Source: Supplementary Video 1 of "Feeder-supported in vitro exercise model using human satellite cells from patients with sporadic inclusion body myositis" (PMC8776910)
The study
The authors grow human myotubes on a layer of mouse 3T3L1 fibroblasts (feeder cells), apply electrical pulse stimulation (EPS), and compare myotubes from healthy people with myotubes from patients with sporadic inclusion body myositis, a progressive muscle disease.

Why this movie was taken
It is the healthy control, labelled "Control myotubes" in the frame. The myotubes were differentiated for 7–8 days on the feeders, then given EPS (1 Hz, 4-ms pulses, 20 V/25 mm) for 24 h in total, in three 8-h sessions. Filming was during about the last 15 min of EPS. It is a single grey-scale transmitted-light view (20× objective) with no fluorescent marker, so brightness reports only cell shape and edges. The text cites this movie for myotubes from healthy donors' primary satellite cells, but a figure legend also cites it for commercial human myoblasts, so the exact cell source is unsure. Frame interval and scale are not given.

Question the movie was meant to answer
Do control myotubes on feeder cells move during electrical stimulation, and if so, which parts of the field move, how much and with what timing?

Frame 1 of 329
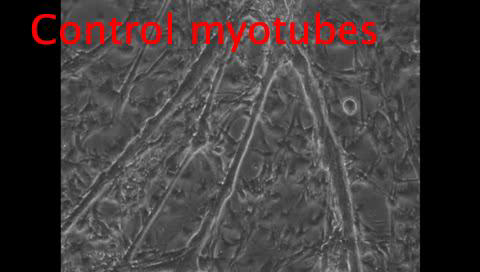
The field holds human myotubes, multinucleated muscle cells formed by myoblast fusion, lying on a layer of mouse 3T3L1 fibroblasts. The myotubes are the long, nearly straight cells with parallel, refractile edges. Several run across much of the field, and two converge on a shared region, where they may be fused, branched or simply attached side by side. The irregular, flatter material between them is probably mostly feeder cells and matrix, which would anchor the myotubes and let them shorten repeatedly without peeling off. The isolated round body beside one myotube is probably a rounded or detached cell.

In skeletal muscle, a pulse depolarises the membrane, the voltage sensor Cav1.1 opens RyR1, and calcium released from the sarcoplasmic reticulum binds troponin, letting myosin pull on actin. Calcium is then pumped back and the cell relaxes. At 1 Hz, mature myotubes should therefore twitch about once per second. The movie tests whether these cells do, and whether motion starts in myotubes or is passed on to their neighbours.

After nearly 24 h of stimulation, the myotubes remain elongated and attached, with no obvious widespread collapse. One still frame cannot show whether they are contracted or relaxed, and sarcomeres are not resolved, so contractile maturity remains open.

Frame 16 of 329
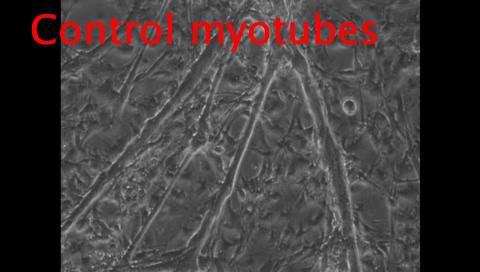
Both long myotubes twitch in this interval. At about frame 5 the region where they converge is drawn toward the shafts, while the lower parts of both shafts are drawn the opposite way, toward the convergence. Opposite ends moving toward each other mean that the cells shorten, by only about 1 to 2% of the length in view. The pull is almost complete within two or three frames and holds until about frame 12. By frame 16 roughly two thirds of it remains, so the apex still sits displaced into the gap and its arch looks less continuous than at frame 1.

Myosin pulling on actin after electrically triggered calcium release is the likely cause. Distant feeder areas stay still, so neither drift nor a shaken dish explains the movement. The displacement is at most about a quarter of a shaft's width because adhesions to the feeder layer probably hold the cells nearly isometric. One twitch cannot show a rhythm, and the pulses are not marked.

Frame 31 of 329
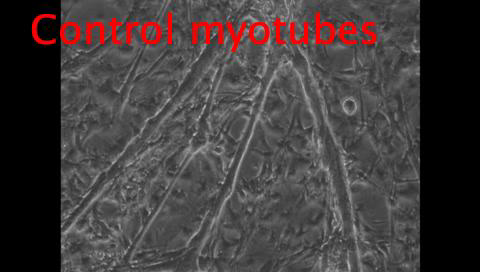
The myotubes finish relaxing from the twitch that began near frame 5. The convergence slides back away from the shafts, the lower shafts slide back the other way, and half of the displacement is gone by about frame 17 or 18. The cells are close to their resting length by about frame 28, and at frame 31 they are quiet, so the arch at the apex is as continuous as at frame 1.

The return takes far longer than the pull, which needed only two or three frames. That asymmetry is expected of a twitch: calcium release is quick, whereas force falls only as calcium is pumped back into the sarcoplasmic reticulum and cross-bridges detach. Stretched adhesions and feeder matrix then probably pull the cells back to their starting positions. The complete return argues against slow feeder-cell remodelling or yielding of the junction, which would leave a lasting change. The movement is small enough to be missed by eye along the shafts.

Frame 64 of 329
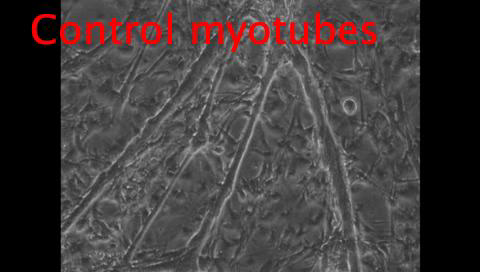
Both long myotubes complete a second full twitch, so the matching appearance at frames 31 and 64 hides a whole cycle. They shorten abruptly at about frame 35, 30 frames after the first onset, hold the pull for about eight frames, are half relaxed near frame 47 and are quiet again before frame 64. The geometry repeats the first twitch: the convergence moves toward the shafts and the lower shafts move toward the convergence.

A repeat in the same places, directions and size fits muscle cells answering the stimulator better than membrane ruffling, which would be neither so abrupt nor so repeatable. Distant feeder areas remain still, which also argues against vibration or a focus shift of the whole dish. The cells return to their starting length, so the twitch leaves no visible shortening, detachment or damage. Two onsets give a single interval; if each answers one 1 Hz pulse, the movie runs at about 30 frames per second.

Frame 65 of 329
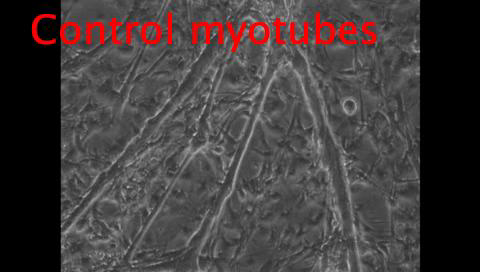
Both long myotubes begin a third twitch in this single frame step, again 30 frames after the last. The convergence jumps toward the shafts and the lower shafts jump toward the convergence, covering about 55 to 70% of the full movement at once. The apex therefore drops into the gap and its arch breaks up, while the inner edge of the myotube beside the rounded cell shifts with it. The rounded cell is nudged the same way by a much smaller amount, whereas distant feeder areas do not move.

Both myotubes, and both ends of each, start within the same frame. The pulse probably depolarises all of them together, as an electric field across the dish should, so a delay of the kind expected if one cell slowly dragged the other is not seen. Faster differences would be hidden within one frame. Three onsets at equal spacing make spontaneous, irregular activity unlikely.

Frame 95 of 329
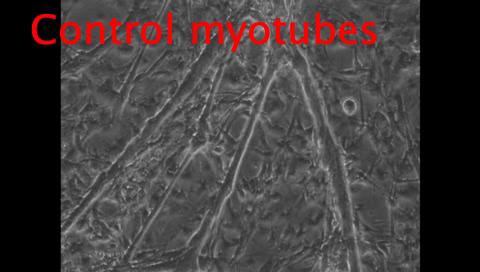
The long myotubes complete the third twitch and start a fourth at frame 95, so both ends of this interval catch the same moment of onset and look alike. In between, they reach full shortening by about frame 68, hold it until about frame 72, are half relaxed near frame 77 and lie at rest by about frame 90. At frame 95 the convergence has again jumped toward the shafts by about two thirds of its full travel.

The timing is lopsided in the same way each time: a pull within two or three frames, a hold of about eight, then a slower return. Human myotubes clear calcium about six times more slowly than adult muscle fibres and contain little of the SERCA pump (PMC4545874). Slow calcium reuptake may therefore set the pace of relaxation here, although elastic recoil of the attachments would shape it too, and calcium is not visible.

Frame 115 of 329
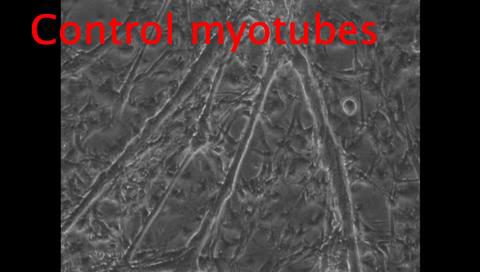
The long myotubes pass through the fourth twitch and are nearly relaxed at frame 115. They complete their pull by about frame 98 and are half recovered at about frame 107, with only 10 to 15% of the shortening left at the end. The inner edge of the myotube beside the rounded cell lies back near its resting line, which is why its course differs slightly from frame 95, when the pull was under way.

The movement spreads a little beyond the contracting cells. The rounded cell and material low in the gap follow the nearest myotube by a quarter to a third of its travel and then return, while feeder areas farther away stay still. Adhesions and matrix probably carry the force outward, with the displacement dying away over a short distance. That is how a feeder layer would keep myotubes anchored: it yields a little with each beat and springs back.

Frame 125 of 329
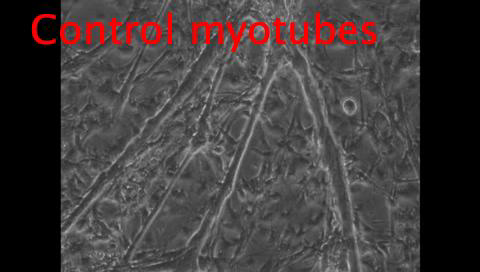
The long myotubes settle to rest and then begin a fifth twitch at frame 125. They creep back the last few percent and stay quiet until frame 124, after which the convergence jumps toward the shafts and the lower shafts jump toward the convergence within one frame. The step at frame 125 is about two thirds of the full movement, so the apex again looks lower and more broken than just before.

The quiet stretch is informative. No extra twitch appears between beats, so the cells are not firing spontaneously in this view and wait for whatever sets the 30-frame interval. The stimulator is the obvious candidate. Resting to nearly full length also means that calcium is probably low enough for force to have fallen almost to baseline, so each pulse starts from a relaxed cell. Beats of this kind do not build into a sustained contraction.

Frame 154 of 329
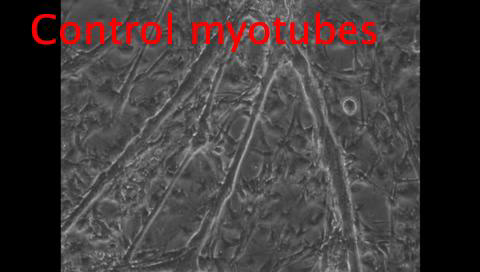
The long myotubes finish the fifth twitch and are at rest by frame 154. They are fully shortened by about frame 128, half relaxed near frame 138 and back within a few percent of resting length by about frame 149. Comparing only the two ends of the interval shows a modest change because frame 125 was caught partway through the pull, but the cycle between them is complete.

The cells return to the same positions after each beat. Late in about 24 h of stimulation, that means the adhesions to feeder cells and matrix are behaving elastically: they stretch a little, store some of the energy and probably help to pull the myotubes back out. Slipping or peeling would leave the shafts progressively displaced. The small travel, about 1 to 2% of length, fits nearly isometric contraction, though weak force production would look the same without a force measurement.

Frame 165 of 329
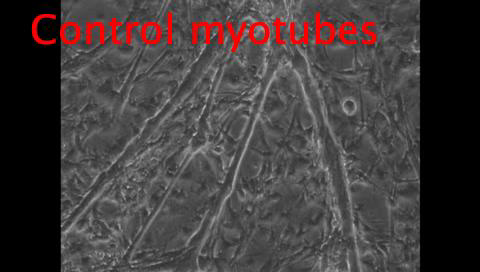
The long myotubes twitch for the sixth time, starting at frame 155. The pull is nearly complete by frame 158, so the open apex at frame 159 is the plateau of this beat and not a separate event. By frame 165 relaxation has begun and about two thirds of the shortening remains.

The pattern of movement shows where the force comes from. In each myotube the upper part moves down the shaft, the lower part moves up it, and a stretch between them stays almost still along its length. A cell dragged by a neighbour would move all one way; one that contracts between two attached ends draws both toward a quiet point, as here. Both long myotubes are therefore probably contracting themselves. They also shift slightly sideways, the partner of the myotube beside the rounded cell most clearly, perhaps because curved shafts straighten under tension. Sarcomeres are not resolved, so which stretches contract most is unknown.

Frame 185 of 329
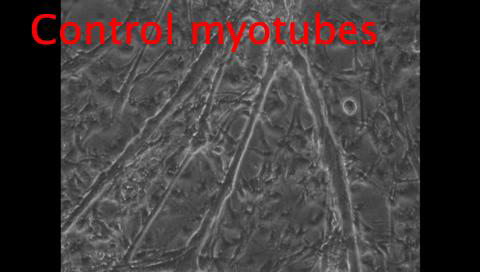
The long myotubes relax from the sixth twitch and start a seventh at frame 185. They are half recovered near frame 167, quiet by about frame 179, and then jump again, so the open apex at frame 185 belongs to a new pull and has not simply persisted from the previous one.

Each onset still comes 30 frames after the last. If every beat answers one 1 Hz pulse, the movie plays at about 30 frames per second, close to standard video rate. The pull would then take under a tenth of a second, the hold about a quarter of a second, and half of the recovery would be reached about 0.4 s after onset. Those times are plausible for slow, immature human muscle cells, but they rest on an assumed frame rate. The cells would still have about a quarter of a second of near rest before the next pulse.

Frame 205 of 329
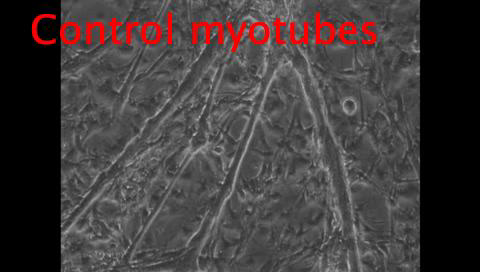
The long myotubes complete the pull of the seventh twitch and are nearly relaxed at frame 205. They hold full shortening to about frame 192, are half recovered near frame 197 and keep only 10 to 15% of it at the end. The apex has therefore closed back to an almost continuous arch.

The long outlying myotube takes part weakly. In averages over repeated beats its upper stretch slides down its own axis and its lower end creeps up it, with the middle still, about a third to a fifth of the travel seen in the two converging cells. This movement also builds more slowly and is still near its peak while the converging cells are relaxing. Because its two ends approach each other, it probably shortens a little itself rather than being towed. Fewer organised sarcomeres or firmer attachment could explain the smaller response. Compression may blunt and delay such small movements, so its timing is less secure.

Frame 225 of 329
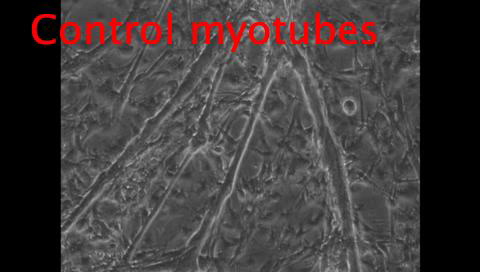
The long myotubes rest until about frame 214 and then make their eighth twitch. They are still at rest at frame 212, the convergence jumps toward the shafts at frame 215, the pull is full by about frame 218 and holds through about frame 222, and roughly two thirds of the shortening remains at frame 225.

Neither shaft visibly thickens, and that need not argue against contraction. A cell that keeps its volume should widen by only about half the percentage by which it shortens, here about 1% or less, which is too little to see. Length change between attached ends is the more sensitive sign. The rigid course of the shafts and the small travel both fit cells that put most of their effort into tension on their attachments. The apex shows this best because it lies near the part that travels furthest.

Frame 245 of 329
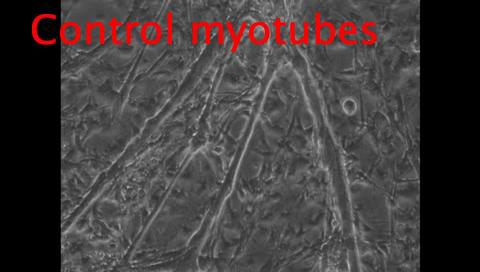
The long myotubes relax from the eighth twitch and begin a ninth at frame 245. Half of the shortening is gone at about frame 227, the apex closes toward its resting arch over the following frames, and the cells stay quiet from about frame 238 to 243. The convergence then jumps toward the shafts again, so frame 245 shows a cell pulling and not a relaxed one.

Relaxation is slow but still finishes before the next onset, so separate twitches do not add up. Human myotubes are known to fuse their twitches into a sustained contraction at lower stimulation rates than adult muscle fibres do (PMC4545874), in keeping with their slow calcium clearance. At the spacing seen here there is a margin, but not a large one. A modestly faster pulse train would probably begin before force had fallen to baseline. That is a guess from the time course, since neither force nor calcium is measured.

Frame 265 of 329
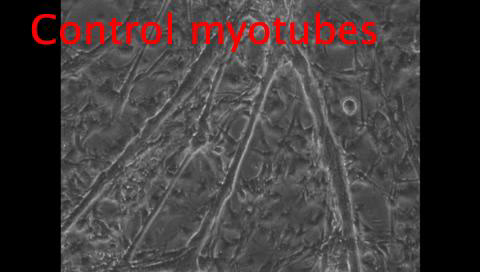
The long myotubes carry through the ninth twitch and are nearly relaxed at frame 265. The pull is complete by about frame 248, half recovered at about frame 257 or 258, and only about 10 to 15% remains at the end. The more open apex around frame 255 and the fuller arch after it are successive stages of this recovery.

The size of the beat is holding steady: across nine twitches the shortening varies by less than a tenth. The cells are therefore excited reliably, and neither fatigue nor rundown of calcium stores shows over this span. Because the whole stretch probably lasts only seconds, it says little about endurance over the 24 h of stimulation. It does show that myotubes stimulated for that long still respond consistently, beat after beat. The surrounding feeder layer yields and recovers with them in the same way each time.

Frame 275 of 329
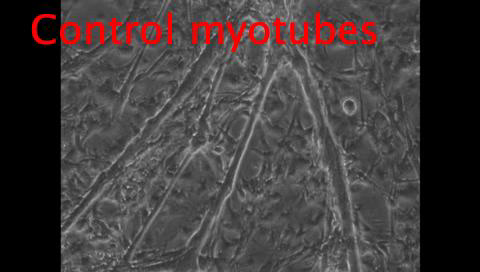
The long myotubes lie almost at rest until frame 274 and begin a tenth twitch at frame 275. Within that one frame the convergence moves about two thirds of its full travel toward the shafts and the lower shafts move toward the convergence, which leaves the apex looking more broken than at frame 265. Nearby material begins to follow, while distant feeder areas stay still.

Ten onsets have now come at equal spacing with none skipped and none added. A muscle cell whose membrane is hard to excite would be expected to miss some pulses, so these cells appear to be driven comfortably above threshold. The spacing also suits a pacemaker outside the cells better than a spontaneous one, because cultured myotubes beating on their own would probably drift in rate. The movie carries no pulse marker, so the match to the 1 Hz stimulator remains an inference, though a strong one.

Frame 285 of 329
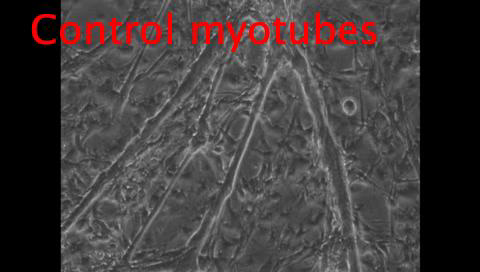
The long myotubes reach and hold full shortening in the tenth twitch, then start to relax. The pull is complete by about frame 278 and steady to about frame 282; by frame 285 about two thirds remains. The convergence stays displaced toward the shafts throughout, so the frame-to-frame differences in the apex within this stretch are detail on top of one sustained pull.

The plateau says something about the active state. Force does not fall as soon as the cells have shortened, so calcium probably stays high enough on troponin to keep cross-bridges cycling for several frames, before reuptake gains the upper hand. Stiff attachments could add to it by stopping further shortening while tension continues to rise and fall unseen. The material low in the gap is pulled along slightly and stays displaced for as long as the myotubes hold, as an elastic neighbour should.

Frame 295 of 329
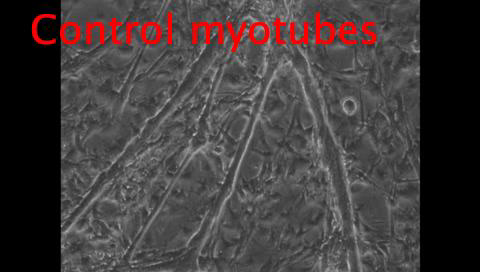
The long myotubes relax from the tenth twitch over this interval. Half of the shortening is lost by about frame 287, and about 15 to 20% remains at frame 295, so the convergence slides steadily away from the shafts and the apex approaches its resting arch. There is no second pull: the movement runs in one direction, fast at first and then with a slow tail.

The tail could have two sources. Calcium removal in human myotubes is slow (PMC4545874), which would leave a little force until late in the cycle. The feeder layer and matrix may also recover slowly after being strained, as soft tissue does. The material low in the gap and the outlying myotube lag behind the converging cells during recovery, which suits a viscous contribution from the surroundings. The movie cannot separate the two.

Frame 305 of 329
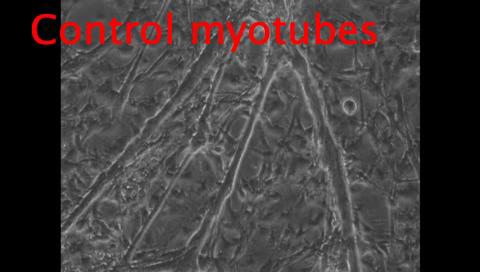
The long myotubes complete their rest and begin an eleventh twitch just before frame 305. They creep back to resting length through frame 303, with the apex in its resting position at frame 302, and then the convergence jumps toward the shafts and the lower shafts move toward it. At frame 305 most of a full pull is already under way.

There is no shorter cycle inside this one. Between beats the apex moves only in the resting direction, so small changes in its texture do not mark extra tugs. The rhythm remains one twitch every 30 frames, with the eleventh arriving when the first ten predict. Regular drive with full recovery is what the exercise model needs: each pulse gives one contraction and one relaxation, and the culture is loaded repeatedly without being held in sustained contraction.

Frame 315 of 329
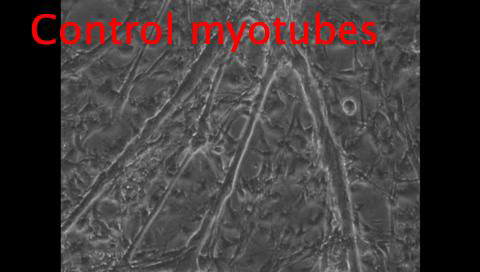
The long myotubes hold the eleventh twitch and then begin to relax. The pull is essentially complete by about frame 308 and stays near its peak to about frame 312; by frame 315 about two thirds of the shortening remains. The apex is displaced toward the shafts from the start of the interval, so its more granular look near the end reflects a cell that is already letting go.

The beat repeats the earlier ones in direction, size and timing, and the rounded cell is again carried slightly with the myotube beside it. Such repeatability makes uneven pulse capture or failing excitation unlikely. Both myotubes also remain in step, as expected if the field excites each of them directly. Electrical continuity through a fused or branched convergence could give the same synchrony, and the movie does not distinguish these.

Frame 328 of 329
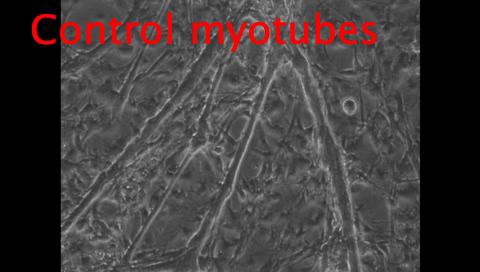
The long myotubes relax from the eleventh twitch and end the movie almost at rest. Half of the shortening is gone at about frame 318, and by frame 328 the convergence and lower shafts lie close to their resting positions, so the apex has its fuller arch again. Shaft width is unchanged and no attachment has given way.

Over the whole movie the two converging myotubes twitch eleven times, about 30 frames apart, each time drawing opposite ends toward each other by about 1 to 2% of the length in view. Movement is strongest at and beyond the convergence and in the lower shafts, fades within a short distance through the feeder layer, is weak in the long outlying myotube and is absent from distant feeder areas. One response to each 1 Hz pulse is the simplest reading, but without pulse marks or a stated frame interval it remains an inference.

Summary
Control myotubes on feeder cells twitch regularly with little net shortening. The two converging myotubes contract eleven times, starting near frames 5, 35, 65, 95, 125, 155, 185, 215, 245, 275 and 305. In each beat the region where they meet is drawn toward the shafts, and the lower shafts are drawn toward that region, so each cell shortens by about 1 to 2% of the length in view. The pull is about 90% complete in two to three frames, holds until about eight frames after onset, is half reversed at 12 to 13 and is about 90% reversed by 22 to 25. Every beat returns to the same position, and nothing detaches.

Known muscle physiology would explain each cycle: depolarisation releases calcium, myosin pulls, and calcium reuptake with elastic recoil restores length. Sarcomeres and calcium are not visible.

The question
Mostly answered. Yes, control myotubes move. Travel is largest at and beyond the convergence, roughly a quarter of a shaft's width, and somewhat less in the lower shafts. The rounded cell and material low in the gap follow by a smaller amount, the long outlying myotube moves weakly, and distant feeder areas do not move. The spacing is even, just under 30 frames, so one beat per 1 Hz pulse would imply about 30 frames per second, a standard video rate. Neither the frame interval nor the pulses are marked, so that link is inferred. Compression does not make the rhythm: the image refreshes every 12 frames, and the movement has direction and a gradual return. The companion movie of patient myotubes also moves about every 30 frames, at a different phase, so rhythmic motion alone does not separate health from disease.

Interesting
First, onset is far quicker than recovery, which at 30 frames per second would pass its halfway point about 0.4 s after onset. Human myotubes clear calcium about six times more slowly than adult fibres and contain little SERCA (PMC4545874), which may set this pace; recoil of the feeder layer could also do so. The asymmetry is certain, its cause is not. Calcium imaging with partial SERCA inhibition would separate them.

Second, opposite ends of each long myotube approach a still stretch between them. That favours active shortening in both cells over one towing the other, and their start within the same frame fits direct excitation by the field. The outlying myotube shows a weaker, slower version, less securely measured. Sarcomere imaging and local blebbistatin would locate the force.

Third, no beat is skipped and beat size varies by less than a tenth, late in 24 h of stimulation. Human myotubes often contract poorly under stimulation (PMC6695424), and co-culture with mouse fibroblasts is reported to help (PMC9395423). Reliable excitation is well supported here; endurance is not, since the clip is short and has no earlier comparison. Recording pulse markers and beat size across all sessions would test it.

